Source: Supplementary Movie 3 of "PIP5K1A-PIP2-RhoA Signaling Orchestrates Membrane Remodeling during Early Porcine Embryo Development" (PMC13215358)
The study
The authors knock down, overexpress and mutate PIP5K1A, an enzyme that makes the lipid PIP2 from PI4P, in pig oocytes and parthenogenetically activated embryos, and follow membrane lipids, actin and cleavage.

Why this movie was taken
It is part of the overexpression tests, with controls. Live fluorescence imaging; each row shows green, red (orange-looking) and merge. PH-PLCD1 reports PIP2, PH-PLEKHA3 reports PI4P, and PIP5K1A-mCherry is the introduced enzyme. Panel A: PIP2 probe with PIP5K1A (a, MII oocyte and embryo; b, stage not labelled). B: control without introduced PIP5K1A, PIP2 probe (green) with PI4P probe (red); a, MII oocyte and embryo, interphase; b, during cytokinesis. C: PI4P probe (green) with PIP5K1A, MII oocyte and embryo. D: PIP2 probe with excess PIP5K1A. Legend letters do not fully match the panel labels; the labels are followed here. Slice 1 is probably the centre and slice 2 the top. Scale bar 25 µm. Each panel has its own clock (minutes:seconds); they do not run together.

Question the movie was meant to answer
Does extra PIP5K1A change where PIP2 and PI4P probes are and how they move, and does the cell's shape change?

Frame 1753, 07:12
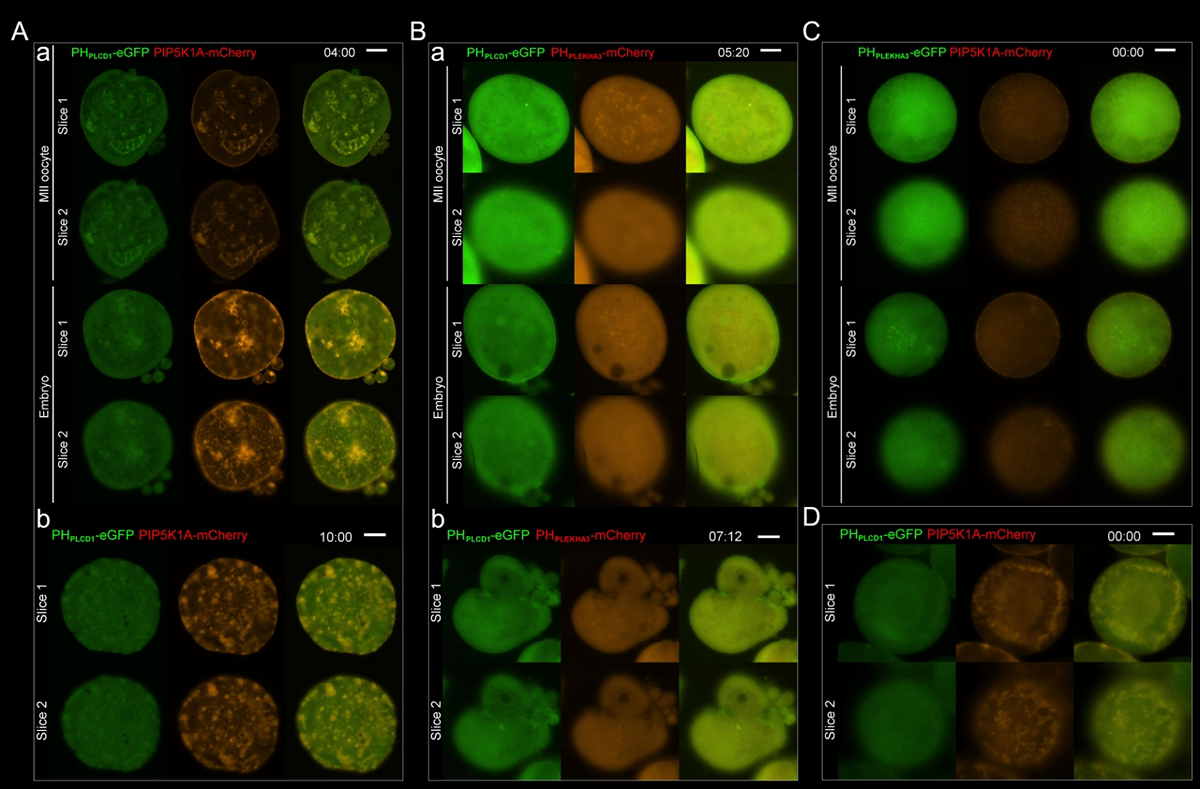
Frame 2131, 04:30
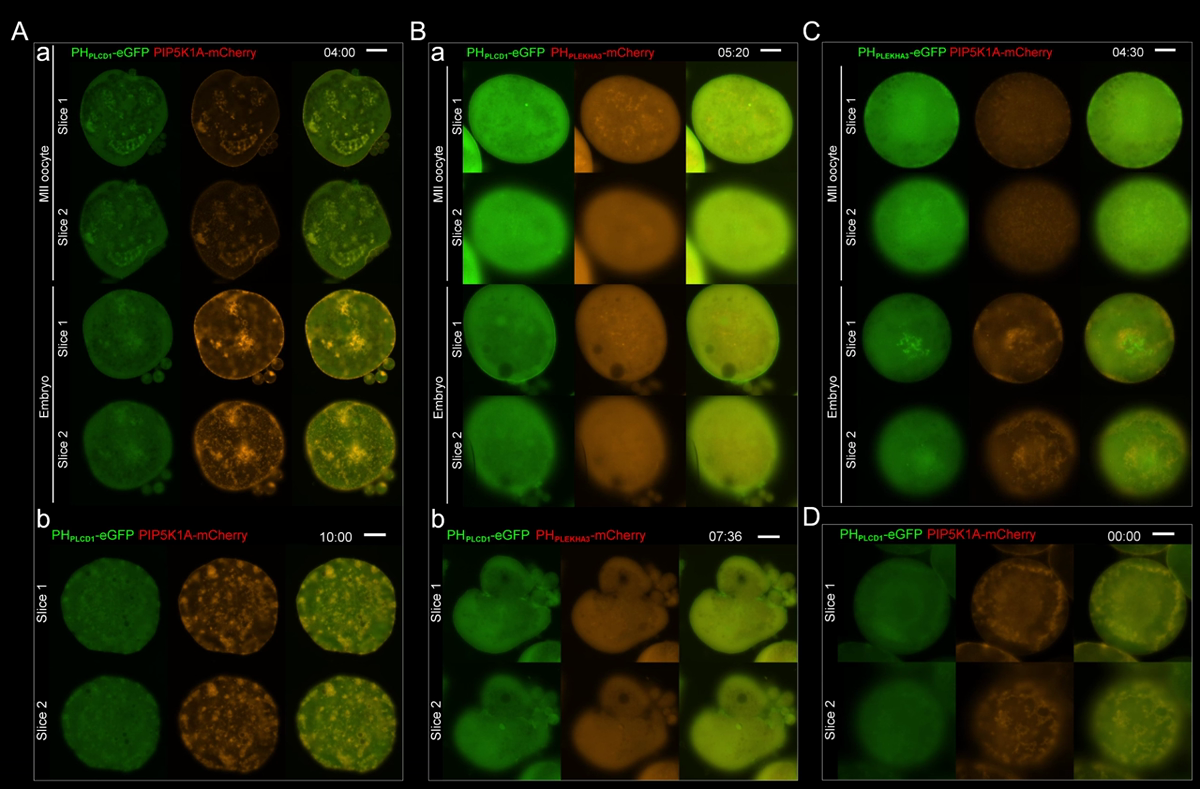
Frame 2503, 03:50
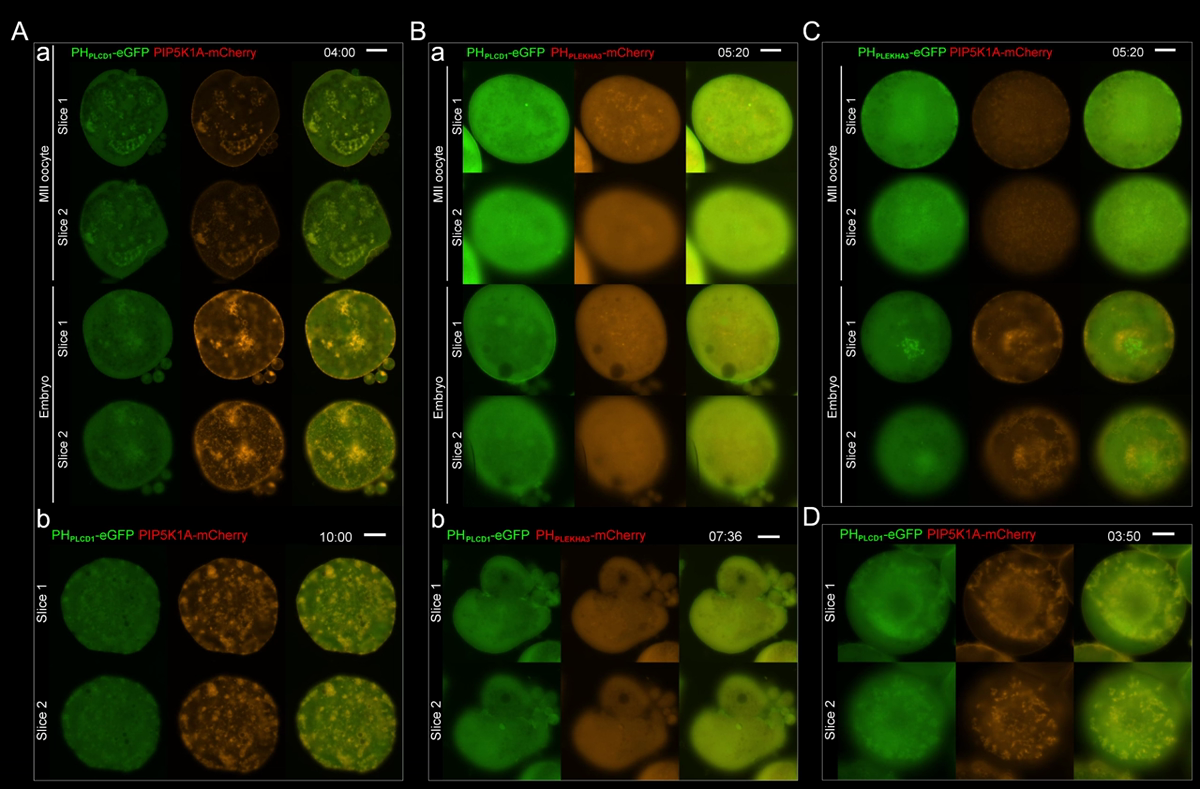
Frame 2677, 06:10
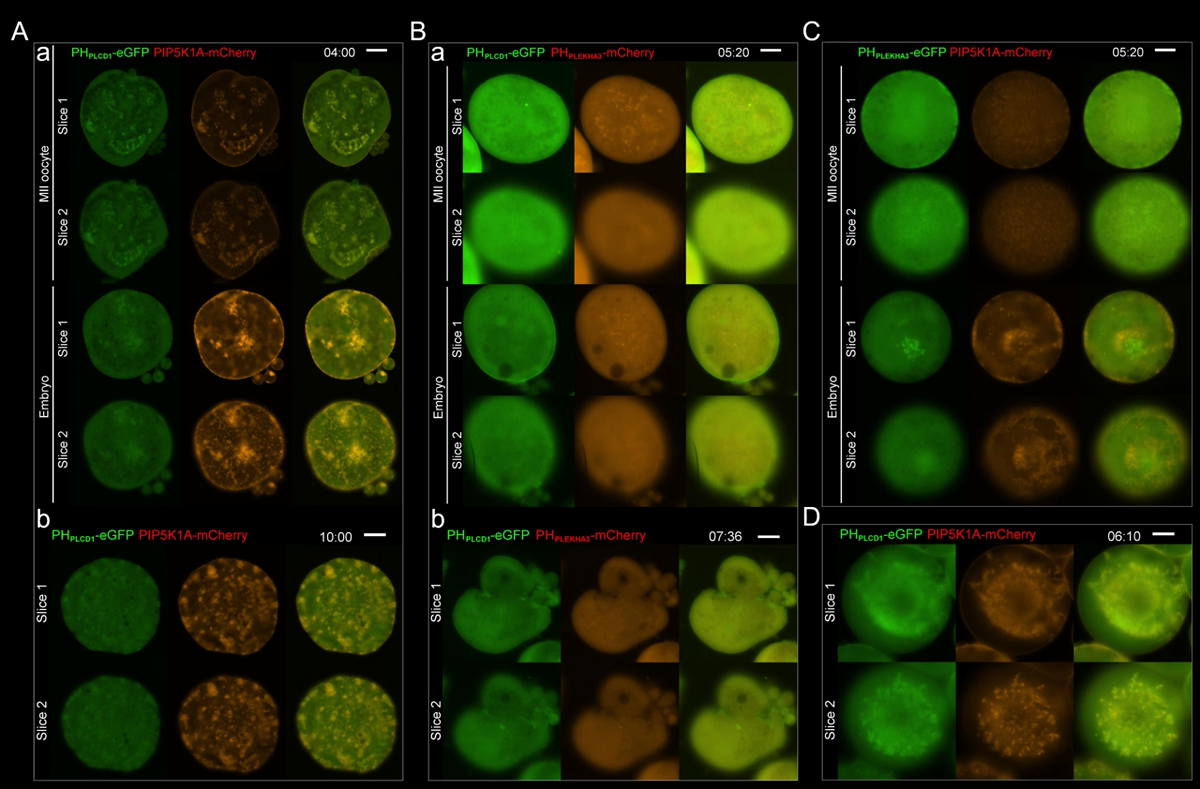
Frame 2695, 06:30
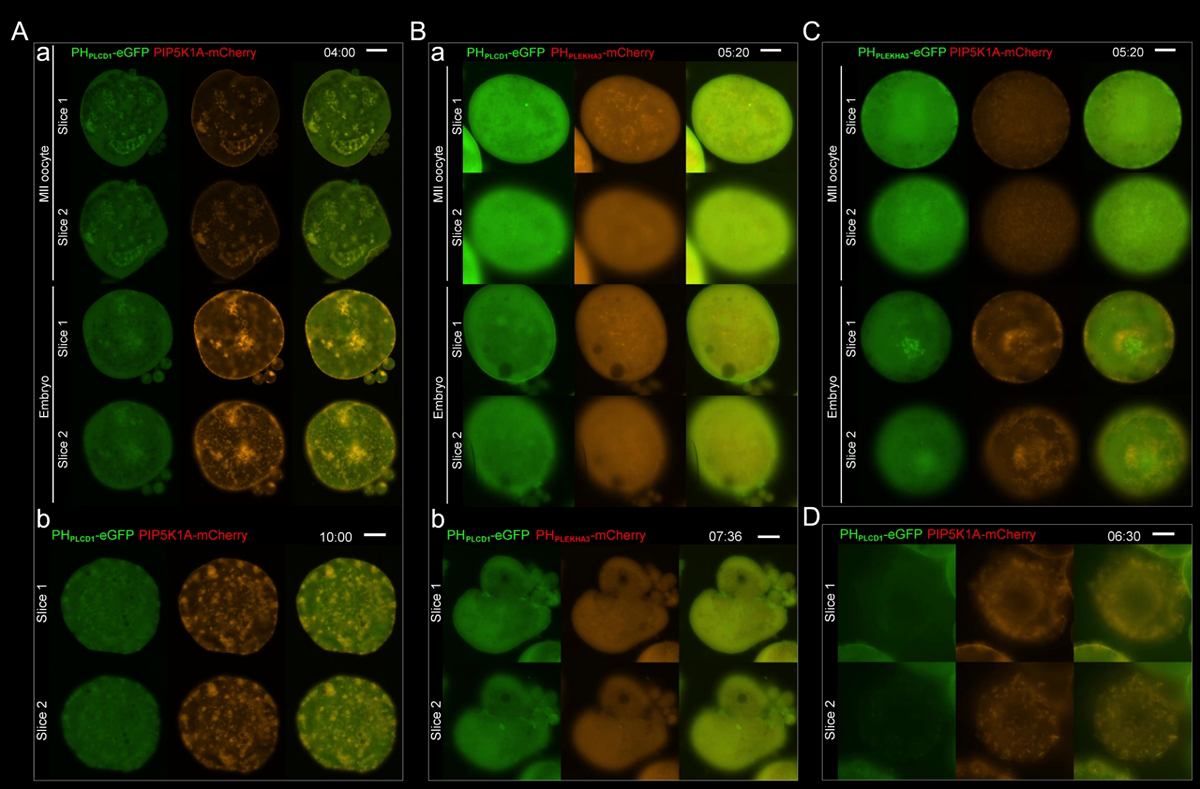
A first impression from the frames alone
A PI4P-probe cluster compacts beside the enzyme that should consume PI4P. Seen: dispersed PI4P-probe puncta become a compact, bright central cluster while PIP5K1A builds up in a neighbouring arc that surrounds or partly overlaps it. The cluster persists to 05:20. Known: PH-PLEKHA3 needs PI4P and usually ARF1, and favours the trans-Golgi network. Inference: adjacent but mostly distinct domains suggest a Golgi-derived pool that the enzyme cannot reach, or one with fast PI4P resupply. Alternatively, both collect separately around a nucleus or microtubule centre as the embryo advances through its cycle, so compaction need not be caused by the enzyme.

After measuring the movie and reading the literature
PI4P-marked spots gather beside incoming lipid enzyme
In 1 of 1 filmed pig embryo given extra PIP5K1A with a PI4P marker, scattered marker spots gather into a central clump and the enzyme collects in an arc beside it; the paper already describes the arrangement, and why the spots gather is untested.

The tests that would decide the cause are missing: no stage-matched embryo without active enzyme, no nuclear, Golgi or microtubule marker, and no full depth stack. The following therefore describes one embryo.

PI4P is the raw material from which PIP5K1A makes PIP2. In the single embryo filmed with a PI4P probe and extra enzyme, spots of the probe begin loosely scattered around the middle and end as a bright clump. Their spread falls from about 21 to 14 micrometres while the embryo widens, and the central share of spot signal rises from 0.24 to about 0.6. The result is clear in three of five filter settings. Flow analysis, validated on synthetic shrinkage, finds only about 12% real inward movement. Loss of outlying spots, central brightening or movement in depth must supply the rest. The claimed persistence after 05:20 is a frozen frame.

The enzyme starts at the surface and later forms a one-sided arc beside the clump. The brightest parts of the two signals end with 0.01 overlap, against 0.08 by chance. Separation is regional: at fine scale the final anticorrelation is no larger than background, and some red signal remains over the clump.

Timing is mixed. Outlying spots are mostly lost before the arc is strong, but half or more of the tight central concentration happens while it builds. So the movie neither shows nor excludes that the enzyme drives the gathering.

The likeliest account is that a perinuclear, Golgi-like PI4P compartment gathers in the centre and enzyme-bearing PIP2 vesicles collect around the same place. The authors' Hoechst images support such a layout. The one live control embryo does not compact; its spots thin out and fade. It has a different fluorophore, shrinks and moves, so it cannot settle the question. That the enzyme cannot reach this PI4P, or that PI4P is rapidly resupplied, is untested; another figure shows patches where both signals coincide.

The paper already states, citing this panel, that the enzyme does not colocalise with the PI4P probe but lies around its dense area. It shows such an embryo in Figure 5F and draws the arrangement in Figure 9. In CHO cells, a protein that draws PIP5Ks inwards also barely overlaps PI4P-type probes. What remains is an unreported time course in one embryo with no replicate movie.

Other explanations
1. Extra enzyme or its PIP2/actin vesicles drive compaction, about 25%. For: the control embryo does not compact; enzyme rises throughout; late concentration coincides with the arc. Against: outlying spots vanish first. The control is n=1, uses mCherry, shrinks and moves.
2. Movement or rotation in depth or focus drift, about 20%. For: only about 12% in-plane contraction; two slices. Against: steady edge sharpness, smooth progression.
3. Enzyme consumes PI4P where it sits, leaving the cluster, about 5% as main cause. For: overlap 0.01 at the end; diffuse green falls after 2066 (89.7 to 84.9), though bleaching or swelling would do this too. Against: total spot signal rises, 2343 to 4700, or 3231 to 4000 with a late decline from 4688.
4. Display or compression artefact, below 3%: structured and progressive.
The control is not evidence of clear dispersal: its weighted radius fell 17.5 to 15.3 px with shrinkage, the ratio to cell radius being unchanged at 0.37, while the bright-pixel median rose noisily 12.6 to 15.8 and spot area fell 376 to 112 px. It fades and thins.

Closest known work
Nearest: PMC13215358 (source, opened): same arrangement stated, shown and drawn; what is left is only the time course in one embryo. PMC6794296 (opened at passages): enforced PIPKH moves PIP5Ks to endomembranes with PIP2, and PIPKH barely overlaps monophosphorylated phosphoinositide probes; CHO cells, no compaction in passages read. PMC6567041 (opened at passages): FAPP1-type PH probes mark TGN and need ARF1; HEK cells, no enzyme. PMC2644288 (opened at passages): fragmented-Golgi marker at ER exit sites in maturing pig oocytes; not embryos, no lipid probe. PMC7864974 and PMC4725770 (search openings only): pronuclear migration and spindle centring in mouse zygotes. Eight searches found no live PI4P-probe compaction in a mammalian zygote; this is not proof of absence.

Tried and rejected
Spot radius including the cell edge gave a smaller fall (26.2 to 22.6 px) because edge gradients were counted. Early spot-level colocalisation then segregation: fine-scale correlation peaks at only 0.08-0.21 with a 1-px offset, so not shown. Closed enzyme ring: it is a one-sided arc. A clear lead of compaction over the enzyme: dropped, since measures disagree. Clear dispersal in the control: dropped. MII oocyte as control: no spots pass threshold late. Movies 2 and 4: no PI4P probe.

